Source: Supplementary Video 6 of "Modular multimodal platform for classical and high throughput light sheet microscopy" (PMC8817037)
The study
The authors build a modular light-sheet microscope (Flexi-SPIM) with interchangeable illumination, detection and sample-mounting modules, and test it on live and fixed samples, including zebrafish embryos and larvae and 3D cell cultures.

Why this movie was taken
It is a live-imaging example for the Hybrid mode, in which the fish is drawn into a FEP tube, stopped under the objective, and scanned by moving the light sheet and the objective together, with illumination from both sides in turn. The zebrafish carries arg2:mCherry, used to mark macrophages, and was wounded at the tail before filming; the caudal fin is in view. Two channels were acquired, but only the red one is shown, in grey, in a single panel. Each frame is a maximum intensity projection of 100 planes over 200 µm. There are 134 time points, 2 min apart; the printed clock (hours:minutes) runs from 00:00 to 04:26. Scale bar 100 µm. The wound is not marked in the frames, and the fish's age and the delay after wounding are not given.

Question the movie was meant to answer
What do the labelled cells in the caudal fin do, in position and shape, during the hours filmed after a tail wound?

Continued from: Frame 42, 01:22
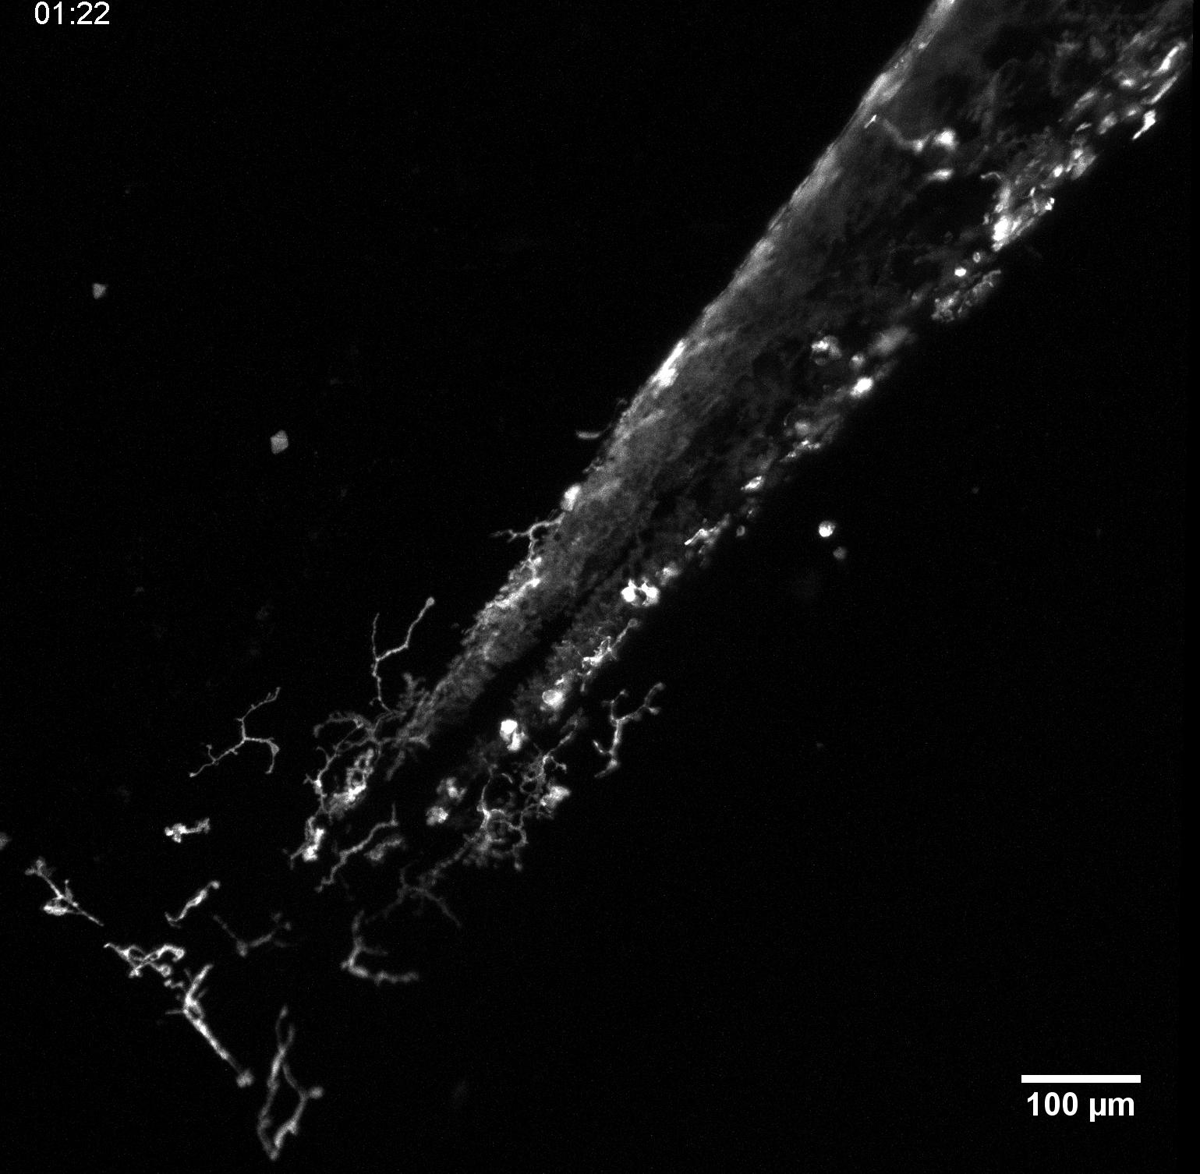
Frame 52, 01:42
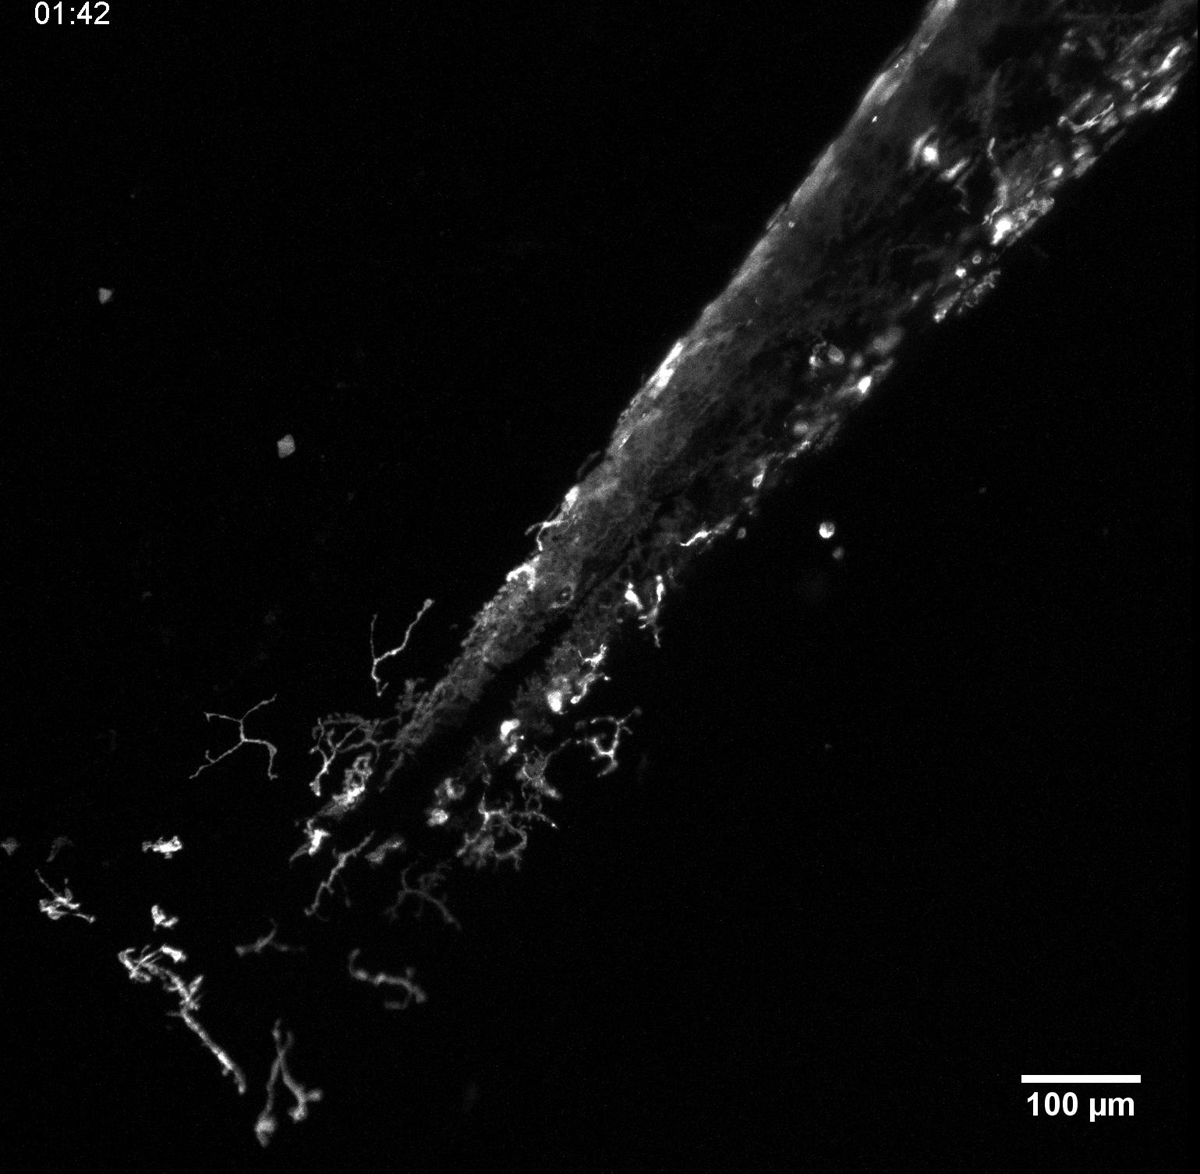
Macrophages along the ventral trunk resume probing. The two rounded bodies seen earlier begin extending at 01:28 and by 01:42 are two slender, elongated bodies reaching toward the fin. Recovered protrusion argues against death, but two cells, daughters or one forked cell would look alike. Nearer the trunk tip, a compact macrophage pushes about 20 µm distally by 01:26, then reverses from 01:36 and rejoins the branched cluster, so a protrusion need not commit a cell to leave.

Just inside the presumed margin, two macrophages each end about 25 µm closer to it. One contracts within 4 minutes, re-extends headward by 01:36, then contracts again, suggesting repeated protrusion and retraction rather than steady chemotaxis. Two cells are too few to show general recruitment.

The margin row stays put; its ventral macrophages extend until their signals join, while the dorsal-most shortens. In the trunk, one cell now shows a ring around a dark centre, perhaps a large vacuole or engulfed unlabelled material, though curled arms remain possible.

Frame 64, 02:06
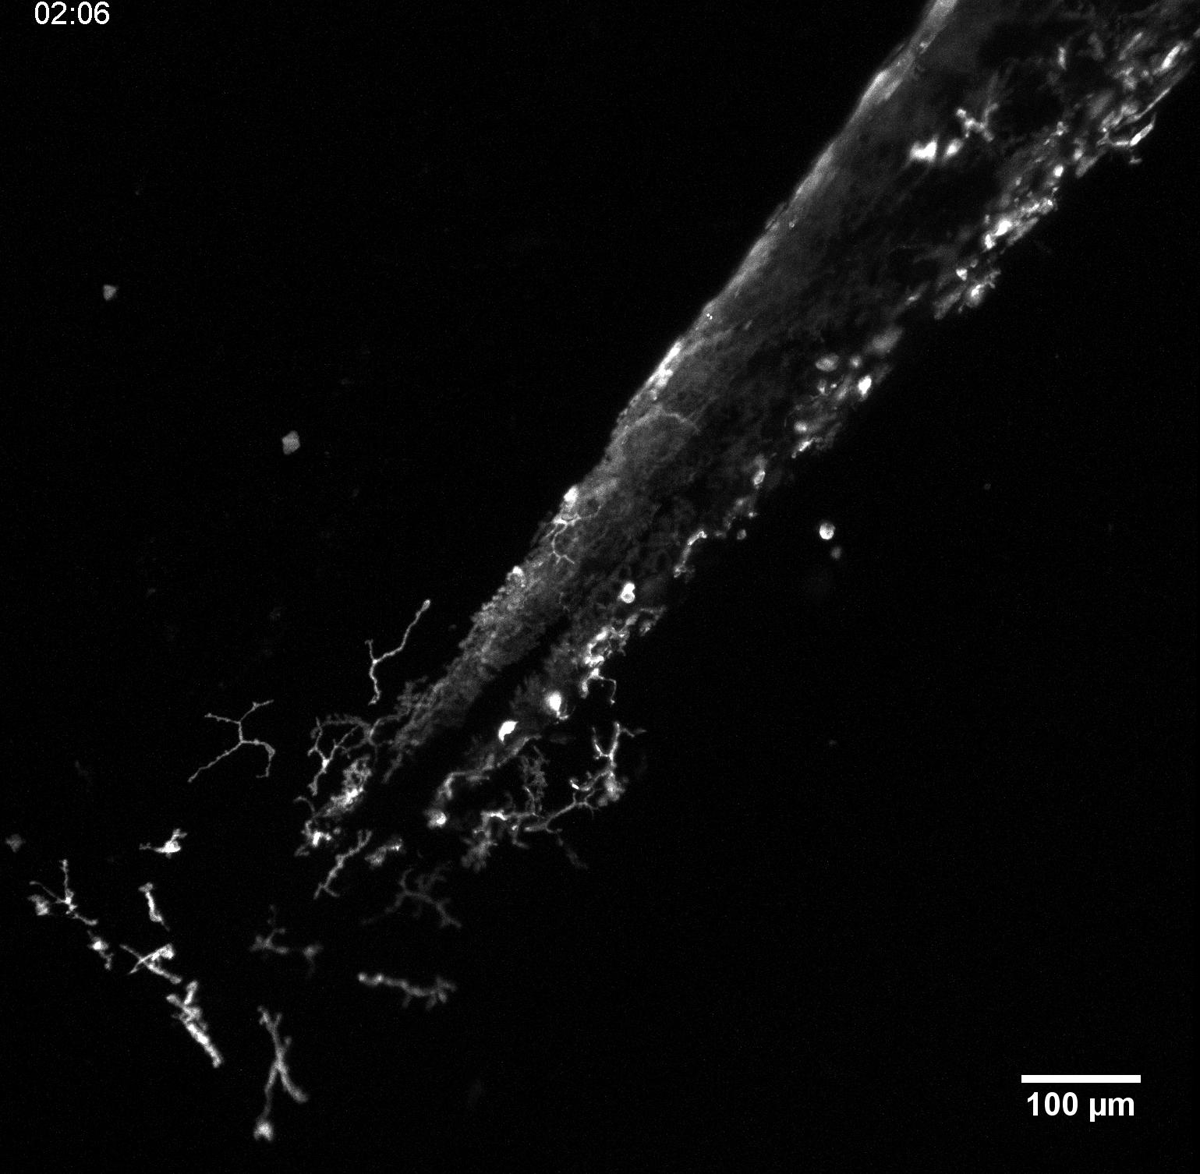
The macrophage row along the presumed wound margin begins to break up. Its long ventral cell pulls in its rear, so the row's end shifts about 30 µm dorsally, and gaps separate cells whose signals had joined. They still remain near the margin, so retention is by place, not by fixed contacts.

A second kind of traffic crosses the same zone: a faint, compact cell leaves the row's dorsal end and passes just inside the margin, covering about 150 µm between 01:42 and 01:52, or 15 µm/min, several times faster than the branched cells. Such amoeboid speed would suit a neutrophil; in another arg2 line, small, fast cells at the wound were neutrophils (PMC10163355).

Beside the ventral trunk, a compact body leaves the branched cluster by 01:50 and seems to join the branched neighbour headward by 01:54. That neighbour thickens, and by 02:02 a long arm links it back to the cluster, perhaps through contact or overlap in projection.

Farther up, one of the two slender bodies apparently rounds up by 01:54 while labelled signal extends distally along the trunk edge, favouring two cells over one forked cell. Near the trunk tip, a compact cell sends a process about 70 µm headward. The trunk cell's ring is replaced by solid patches, weakening the case for a lasting large vacuole.

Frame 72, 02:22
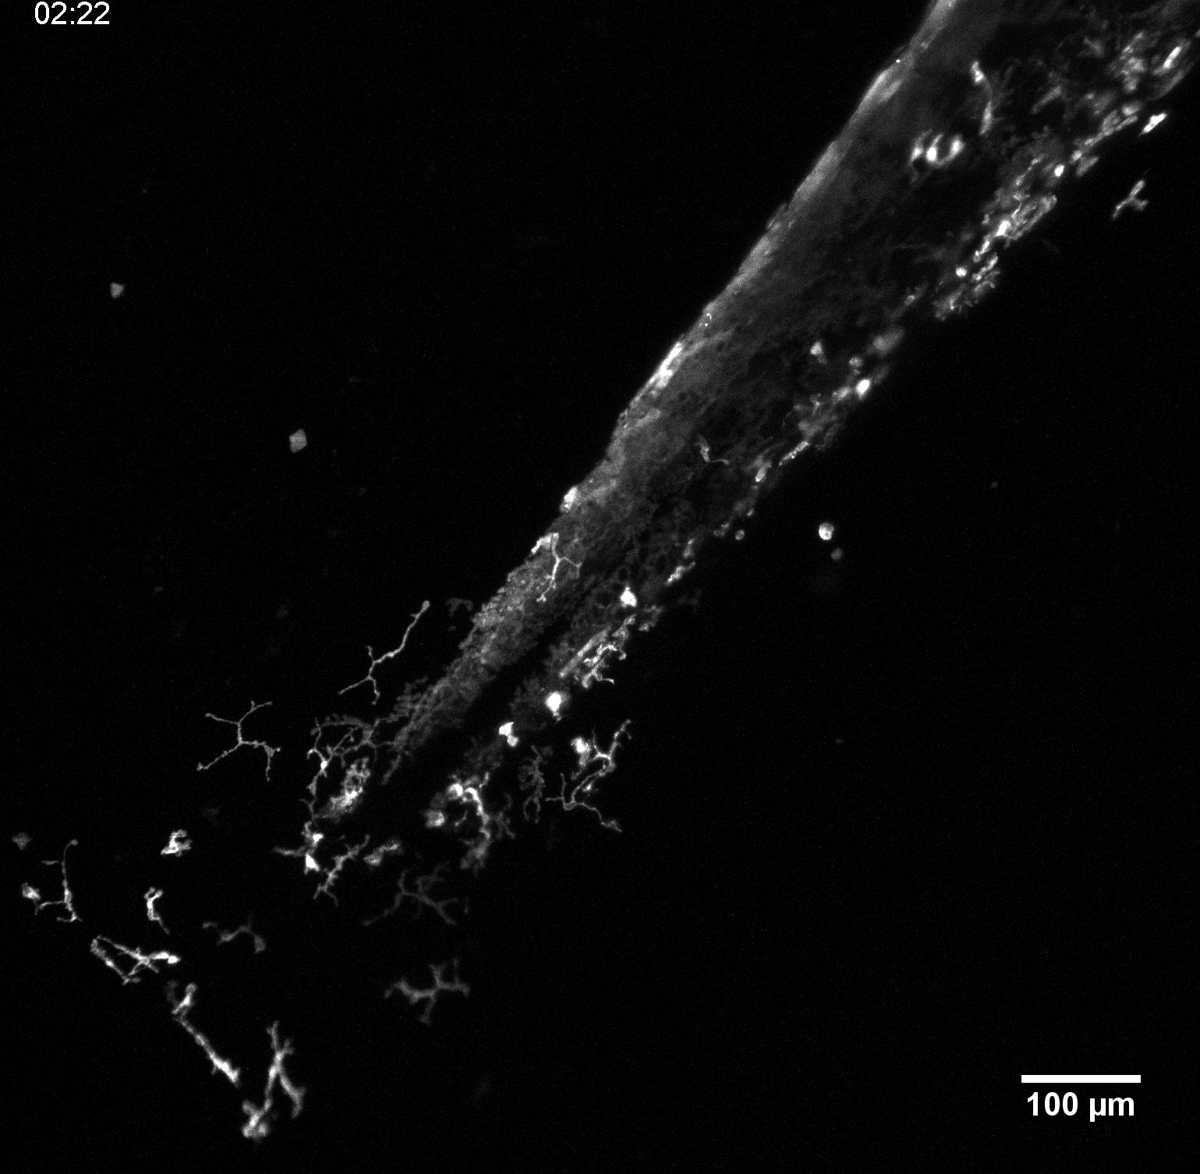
Macrophage contacts form and dissolve within minutes, so the margin row's breakup at 02:06 was temporary. Its long ventral cell thins and re-extends about 25 µm ventrally, its signal meeting that of the compact cell beside the two-pronged cell at 02:18, while that compact cell regrows protrusions; by 02:22 a narrow gap returns. Dorsally, two margin cells join signals again. The row stays near the presumed wound while its contacts change.

Just inside the margin, a dim branched macrophage drifts about 30 µm and ends about 20 µm closer; a neighbour swaps a long shape for several short arms. Approach is still by individual cells. Another faint, fast cell crosses from the dorsal fin, about 120 µm from its start by 02:22, without settling at the margin, so speed alone does not mean recruitment.

Beside the ventral trunk, the long bridge to the cluster is gone by 02:14, fitting brief contact or overlap rather than fusion. A bright body parts from the branched neighbour by 02:22, probably one of two overlapping cells. Farther headward, a macrophage leaves the trunk edge for the ventral fin, perhaps a daughter of the cell that divided. The trunk patches again curve around dark centres, so vacuoles or cargo remain possible.

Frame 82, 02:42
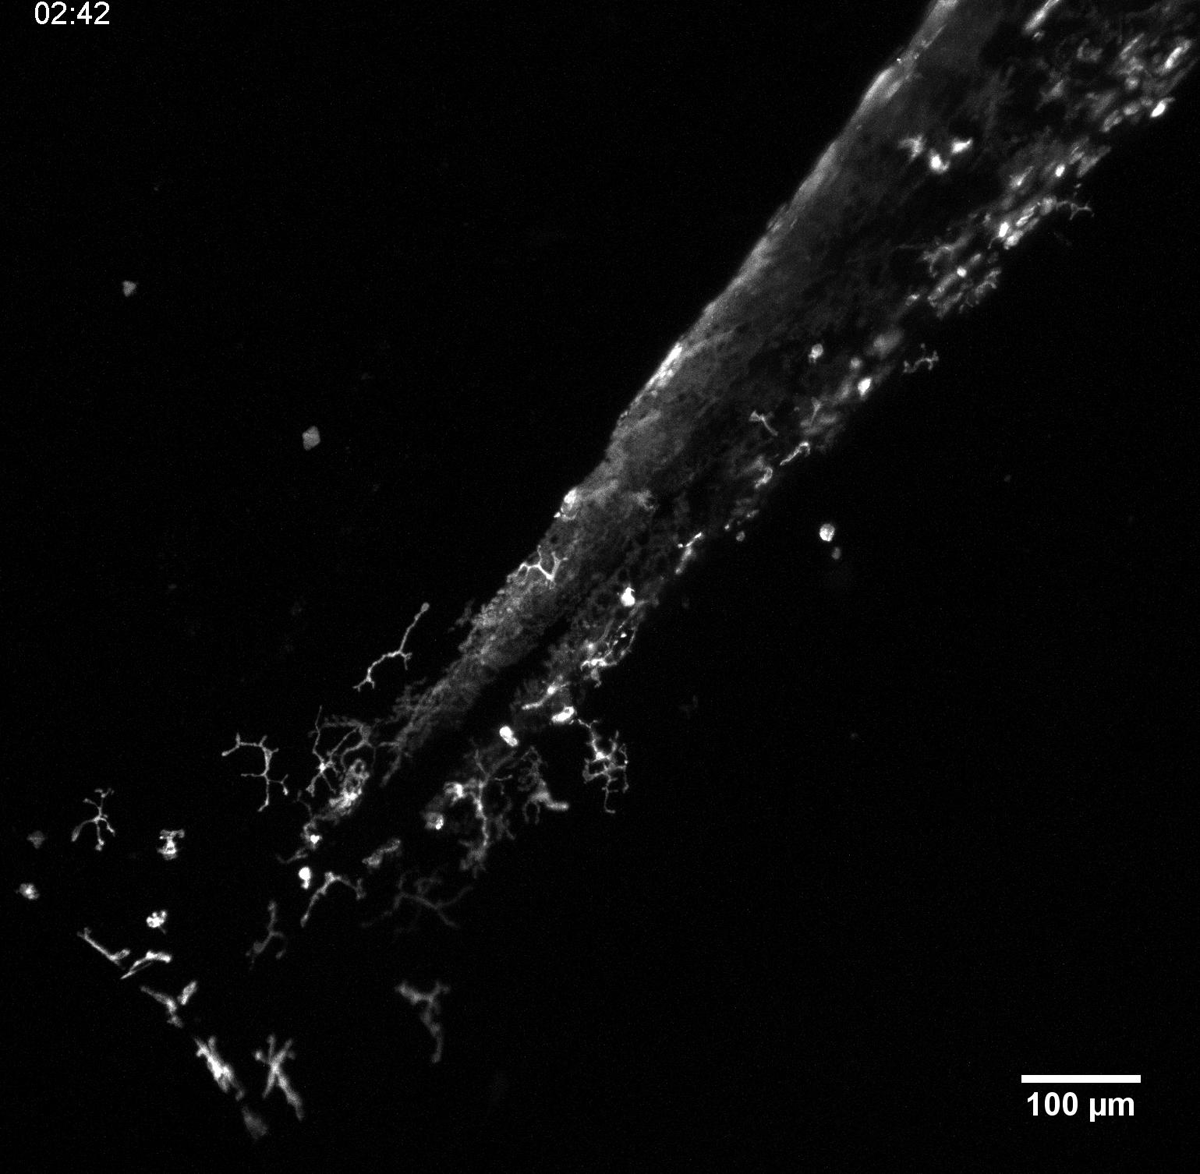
Several macrophages now leave the area around the presumed wound while a thinner margin row remains, so traffic runs both ways. A long cell near its dorsal end pulls in, crawls about 60 µm headward by 02:42 and branches again; a dimmer one inside the margin moves about 25 µm away, most of it by 02:36. Such departures fit local patrol better than collective exit.

In the row, the long ventral cell contracts to a bright, compact body by 02:28. The compact cell beside the two-pronged cell then stretches dorsally, away from it, and from 02:30 its signal runs into the long cell's; by 02:42 the joined signal has shortened. Two cells drawing together explain this lengthening and shortening at least as well as one cell's actomyosin cycling. A faint, mobile body remains beyond the row's ventral end, perhaps one of the fast cells rather than debris.

Beside the ventral trunk, a compact body splits off from the branched cell by 02:38, about 50 µm distal to the bright body seen there earlier, supporting two overlapping macrophages. Farther headward, the ventral fin cell returns to the trunk edge. The curved trunk patches resolve into three clumps, further weakening the vacuole reading.

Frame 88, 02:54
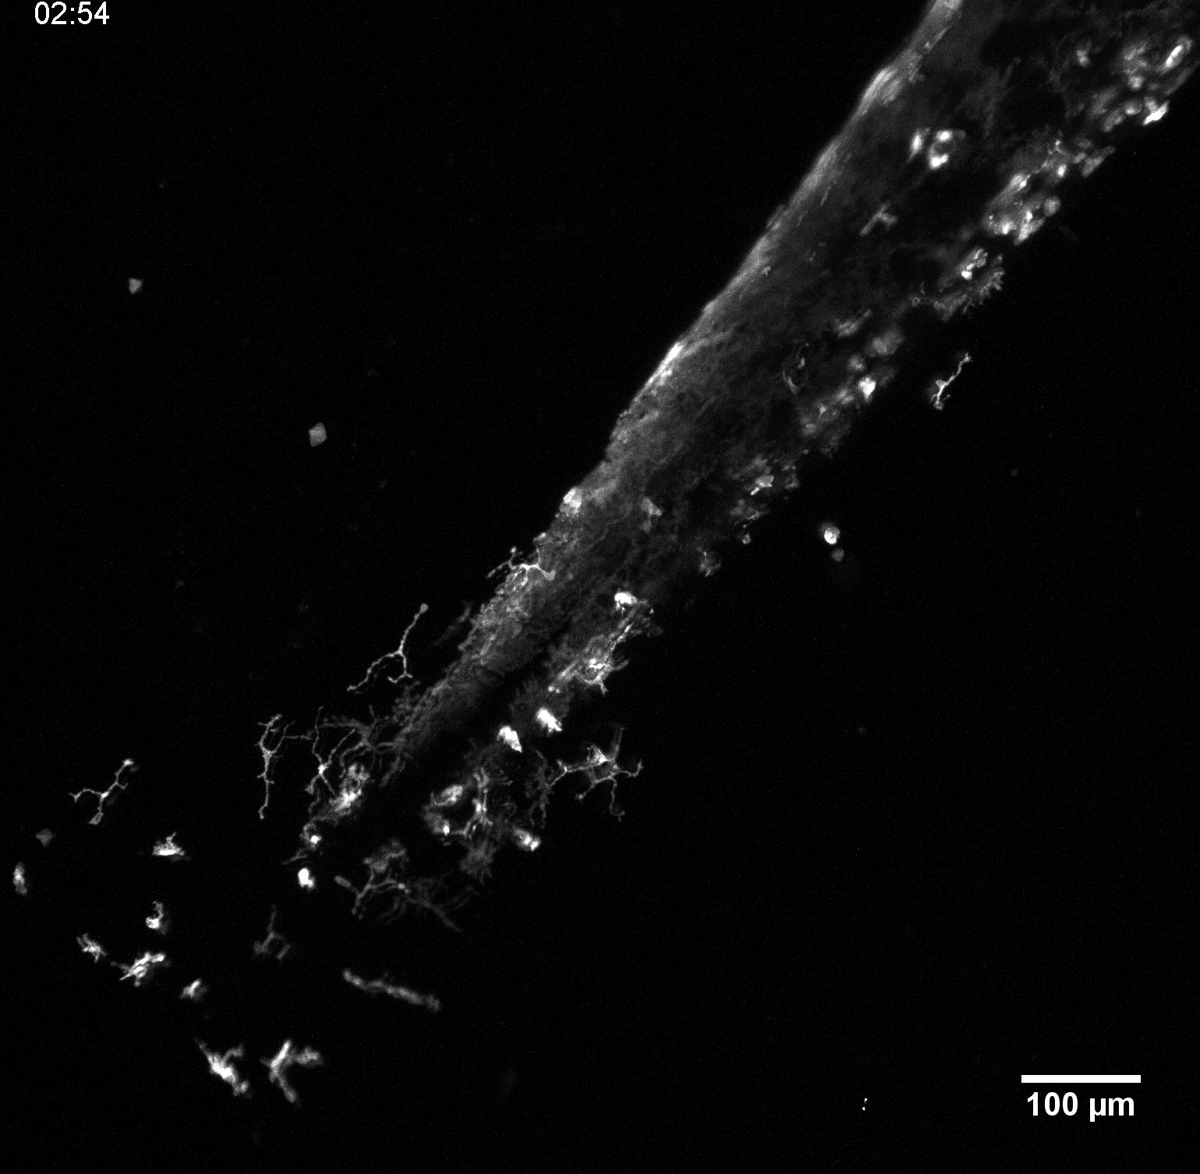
Macrophages in the fin change shape more than position this interval, remodelling where they stand. A dim branched cell ventral to the margin row withdraws its side arms by 02:52 and becomes an unbranched rod about 80 µm long lying across the fin, as if polarising to crawl, though it has not yet travelled far.

The margin row loosens again. One elongated cell shifts dorsally by 02:46, and its signal joins a neighbour's, leaving a compact body and a wider gap. The long ventral cell shortens, re-extends by 02:50 and shortens again, while the two-pronged cell swings an arm toward the head. All remain near the presumed wound, again fitting retention without fixed contacts.

Ventral to the trunk, one macrophage compacts and moves about 40 µm distally, while its star-shaped neighbour lengthens its arms around a fixed body. Farther headward, another moves about 25 µm into the fin. The trunk clumps again curve round a dark centre, better explained by recurrent curling or overlap than a lasting vacuole.

